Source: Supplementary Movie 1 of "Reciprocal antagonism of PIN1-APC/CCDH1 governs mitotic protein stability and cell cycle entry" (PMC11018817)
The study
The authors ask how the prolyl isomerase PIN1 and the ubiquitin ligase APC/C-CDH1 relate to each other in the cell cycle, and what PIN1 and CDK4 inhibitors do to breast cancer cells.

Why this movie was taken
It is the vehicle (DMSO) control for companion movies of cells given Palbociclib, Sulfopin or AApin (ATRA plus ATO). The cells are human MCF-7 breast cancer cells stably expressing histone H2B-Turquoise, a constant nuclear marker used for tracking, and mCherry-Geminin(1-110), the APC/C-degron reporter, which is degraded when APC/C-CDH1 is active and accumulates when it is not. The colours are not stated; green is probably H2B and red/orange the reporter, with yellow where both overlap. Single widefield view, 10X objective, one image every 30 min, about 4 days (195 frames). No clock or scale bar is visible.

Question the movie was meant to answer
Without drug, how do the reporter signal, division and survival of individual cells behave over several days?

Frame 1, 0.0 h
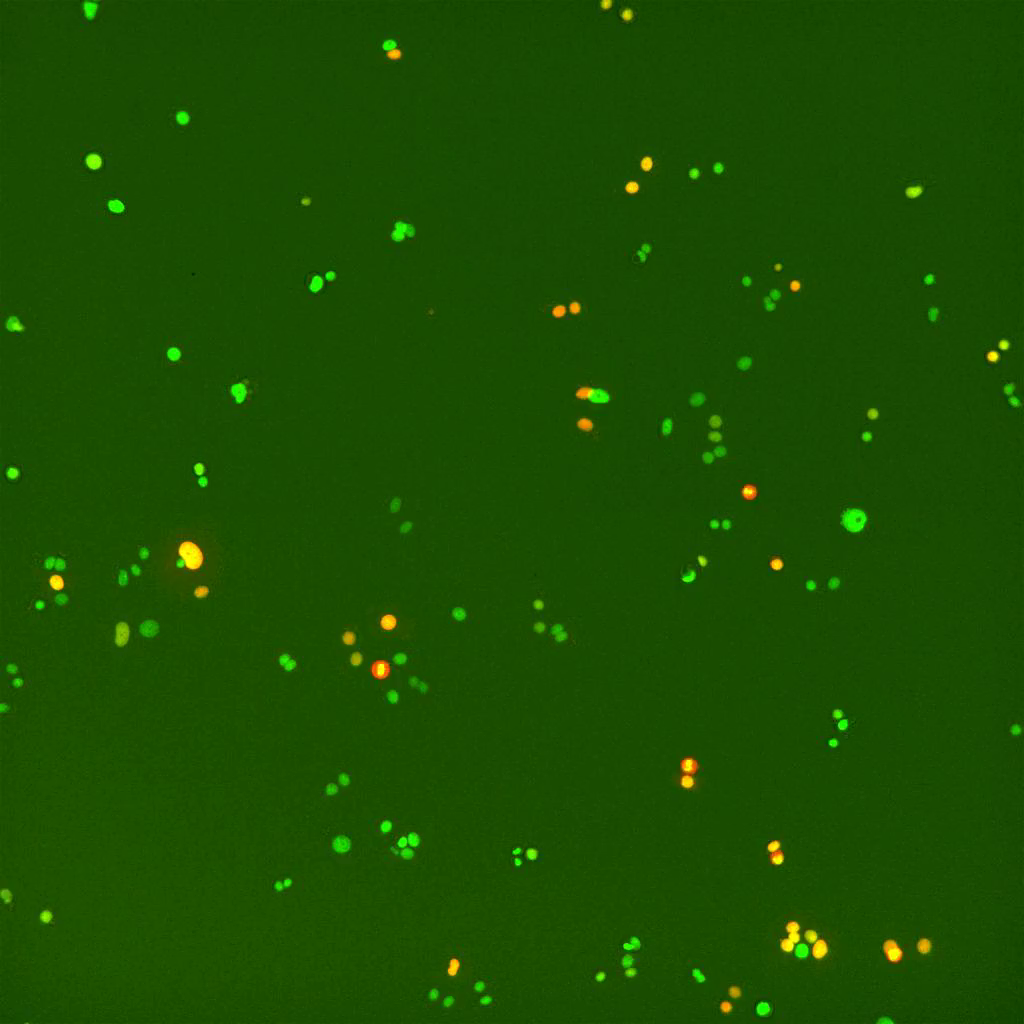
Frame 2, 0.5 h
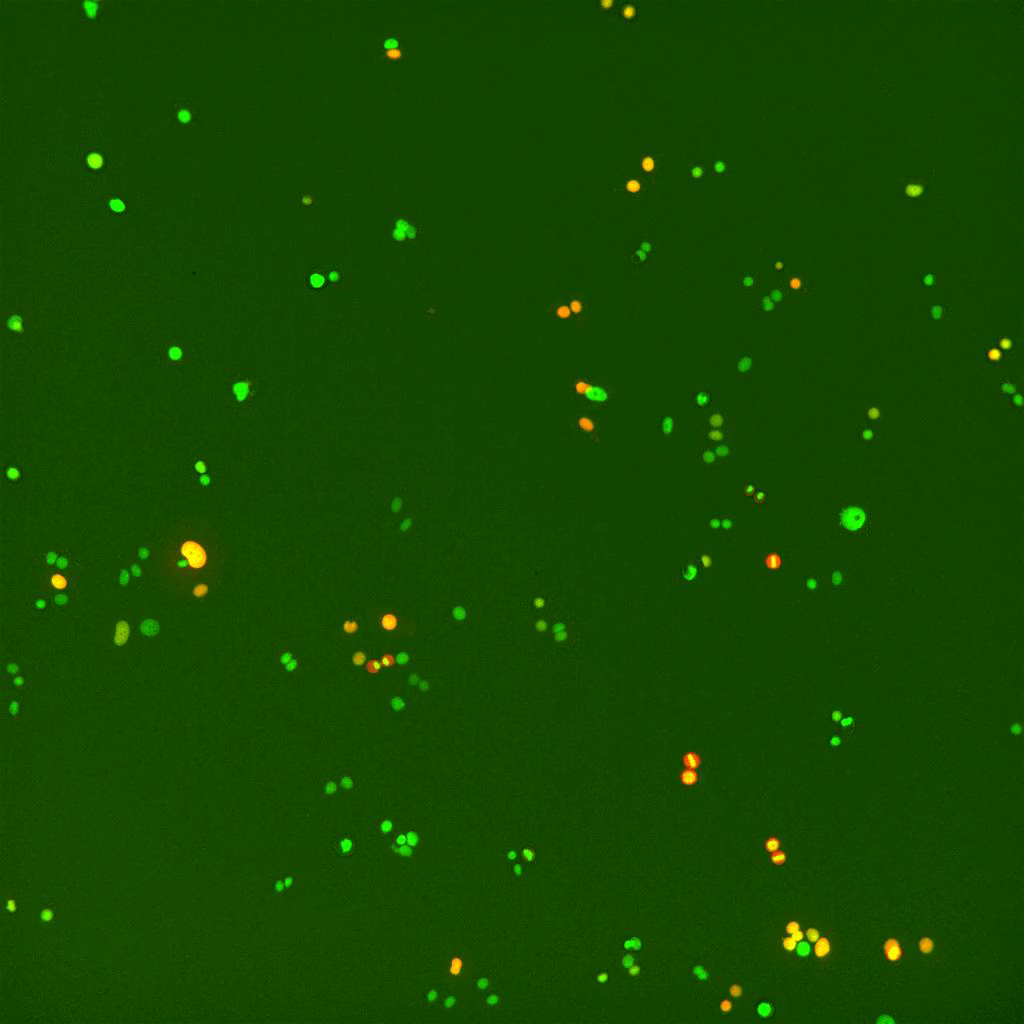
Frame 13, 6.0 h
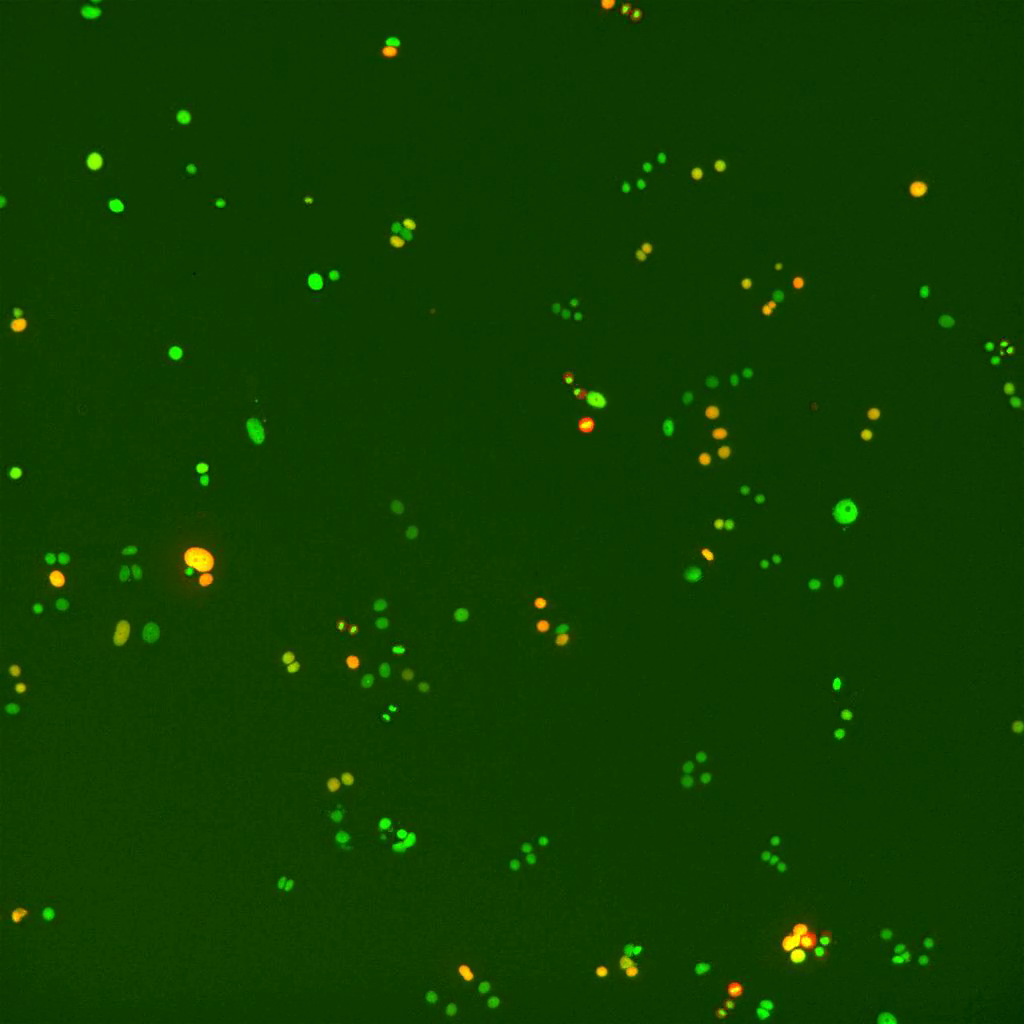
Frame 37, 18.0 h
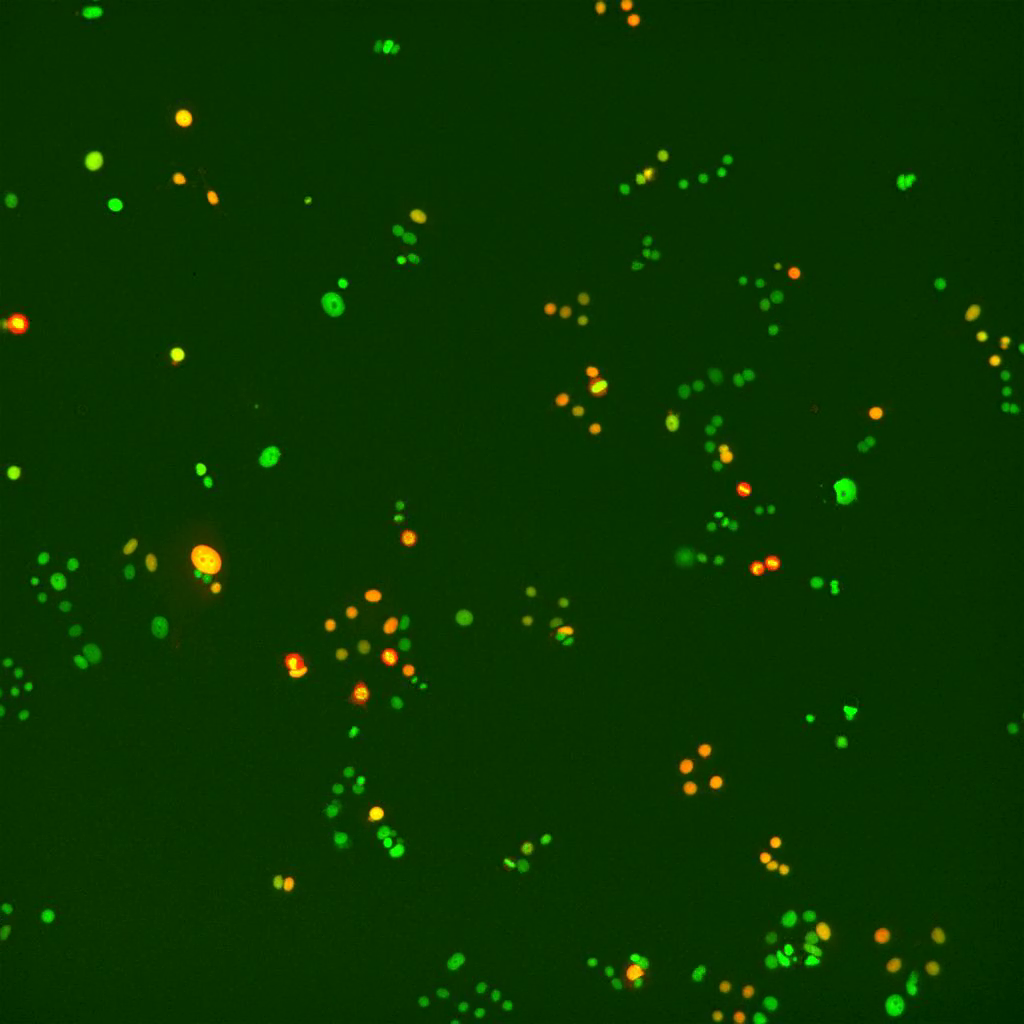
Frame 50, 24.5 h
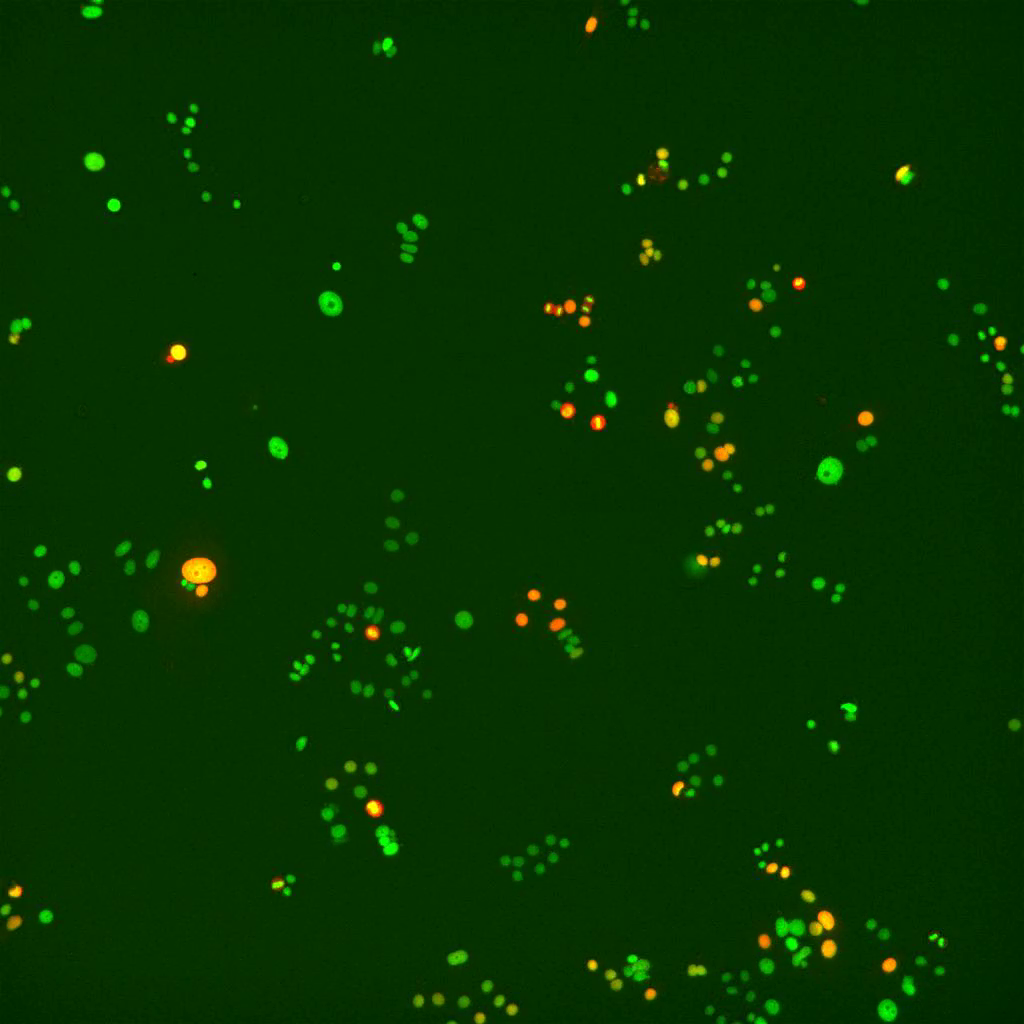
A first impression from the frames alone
A cell reporter-low for about 58 h slowly leaves that state, makes a four-armed mitosis, and its products are then reporter-low for about 27 h. Seen: this nucleus has no close neighbours and barely moves, so it can be followed from 0 h. It stays large, single and reporter-low through at least 55 h, gains only intermediate reporter at about 58-67 h, shows a four-armed H2B figure at 68.5-69 h, and leaves a cluster of nuclei still reporter-low at 97 h. The notes describe only the mitosis. Established: low Geminin reporter fits active APC/C-CDH1, and multipolar spindles missegregate chromosomes. Inference: a long quiescent-like state was reversible, but the cell was probably already polyploid or carried extra centrosomes, so its return to cycling gave non-cycling progeny. Poor reporter expression is an alternative reading of the long low phase.

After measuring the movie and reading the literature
Cell skips one division, then splits four ways
One untreated breast cancer cell was not resting for 58 hours as first thought: its cycle marker rose and fell without a division, stayed low for about 29 hours, rose again, and the cell then split into four nuclei whose marker stayed low for the remaining 27 hours.

First, what cannot be said: this movie has no DNA, centrosome or p21 readout, and only one cell made the full sequence. Cause and mechanism are untested.

The isolated nucleus between two colonies is real and trackable, but its first-described history is wrong. It was reported as reporter-low for about 58 h. Measured, its Geminin reporter rises from the first frame, levels off near 40 by 20 h, and is lost between 23 and 25.5 h. The nucleus stays single, round and uncondensed, and neither area nor H2B signal halves. Yellow-green in the merged stills hid this phase; the red channel shows it.

The trap is the brightness jump at 25 h, present in all four movies at drug or vehicle addition. The fall starts two hours earlier. A crude median of positive nuclei also fell then, but tracked individual nuclei did not dim together, and the jump made no false rise afterwards.

The cell stayed low for about 29 h while growing, became positive from about 54 h, showed a four-armed figure at 68.5-69 h, and separated into four masses. These drew together and stayed lobed, large and reporter-low for 27.5 h. Ordinary tracked nuclei had a median low phase of 5.5 h, a figure biased to tracks that became positive.

The best reading is an endocycle followed by multipolar mitosis. Pre-existing polyploidy could have contributed. The first reader's suspicion of polyploidy and of a reversible low state partly survives.

Skipping is not unique. By eye, 12 of 14 vehicle-movie candidates pass, as do 10 of 15 pre-drug candidates elsewhere, with none clear in the Sulfopin field. Four of the 12 regained reporter: this one divided four ways, one skipped again, one stayed giant and one drifted to the image edge. One in four cannot show that skipping leads to four-way division. Vehicle candidates were also commoner before 25 h, so culture stress may contribute.

The source paper plots reporter and divisions per cell (Figs 3g, 5c) and S/G2/M length (Supplementary Fig. 6j), and speaks of G0/G1 arrest; I found no discussion of skipped mitosis, polyploidy or multipolar division. The biology is known: MCF7 under a PARP inhibitor leave G2, re-enter S phase and, after drug removal, rarely divide multipolarly; cyclin E gives the same reporter pattern in U2OS, with 10% multipolar first mitoses. What is left is one drug-free example, and a caution that low reporter alone does not separate ordinary G1 from a skipped mitosis.

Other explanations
1) First reader: about 58 h of reversible quiescence. Rejected for this cell by the 0-23 h phase; under 5%. Notably another cell, track 48, was low for about 58 h (roughly 20 to 77 h) and returned, but only after its own skip.
2) Incomplete first S phase, ploidy less than doubled. For: dim phase. About 15-20%, overlapping.
3) Already polyploid or with extra centrosomes before frame 1, skip incidental to the four poles. Cannot be excluded: 186 px at start against a median of 135 px in positive nuclei. About 30% as a contributor.
4) Skip caused by plating, light or fresh-clone stress rather than truly spontaneous. Cannot be excluded: main-movie candidates were more frequent per positive nucleus-hour before 25 h (6/1333) than after (7/10816); crowding also lowers later detection.
5) Weak reporter: rejected, the same cell later reached 106; under 3%.
6) Missed mitosis, fusion or cell exchange: every frame 42-56 shows one isolated round nucleus; under 3%.
7) Display jump or medium change: fall precedes it and is not global; under 3%.
8) Products low from failing health or cytokinesis failure rather than arrest: not distinguished.

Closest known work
NEAREST: PMC12871375 (opened, passages; 2026 preprint). MCF7 under talazoparib lose CDK2 activity in G2, enter polyploid G0, 20% re-enter a second S phase; after drug removal rare polyploid MCF7 make multipolar mitoses with aneuploid progeny (Movie S6: endocycling then multipolar mitosis). Same line, same order. Different: genotoxic drug, PCNA/CDK sensors. Left as new: only that it occurs without drug, in one cell.
PMC7619399 (opened, passages): cyclin E in U2OS; geminin loss without H2B condensation, EC-G1, second S phase, 10% multipolar first mitoses. Same reporter logic; induced, other line.
PMC6721694 (opened, passages): heated MCF-7 become polyploid by slippage, cytokinesis failure or fusion and divide multipolarly; 98.2% of control mitoses normal. Other route.
PMC5177773 (opened, passages): paclitaxel-treated Hey cells endocycle by FUCCI; endoreplicated cells can divide multipolarly.
PMC10338338 (search abstract only): cells leave S/G2 without dividing when CDK4/6 activity is lost.

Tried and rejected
Rejected: 58 h quiescence in this cell, weak reporter, background/medium artefact, bleed-through, missed division. A check returned no output; the tracker was rewritten.
Candidates rejected by eye: main 1948 (true mitosis) and 970 (condensed fragment); Palbociclib field 382 (mitosis) and 929 (track swap at the display jump); Sulfopin field 279 (division). Ambiguous: Sulfopin 154 and 435. The Sulfopin field, therefore, gave no clear pre-drug case.
Track quality: 48, 356, 336 and 2034 move under 9 px per frame with smooth area; 101 and 2281 have some steps over 9 px and area jumps of about 0.44 log units from contact with neighbours.
Unverified drug comparison, candidates per positive nucleus-hour before/after: DMSO 6/1333, 7/10816; Palbociclib 5/2012, 16/1305; Sulfopin 3/1827, 60/11937; AApin 7/1254, 36/4341. Post-drug candidates outside DMSO were not checked; at least 5 of 29 checked candidates were false, so no drug claim is made. Multipolar division in cells that had not skipped was not counted, so no enrichment can be stated.

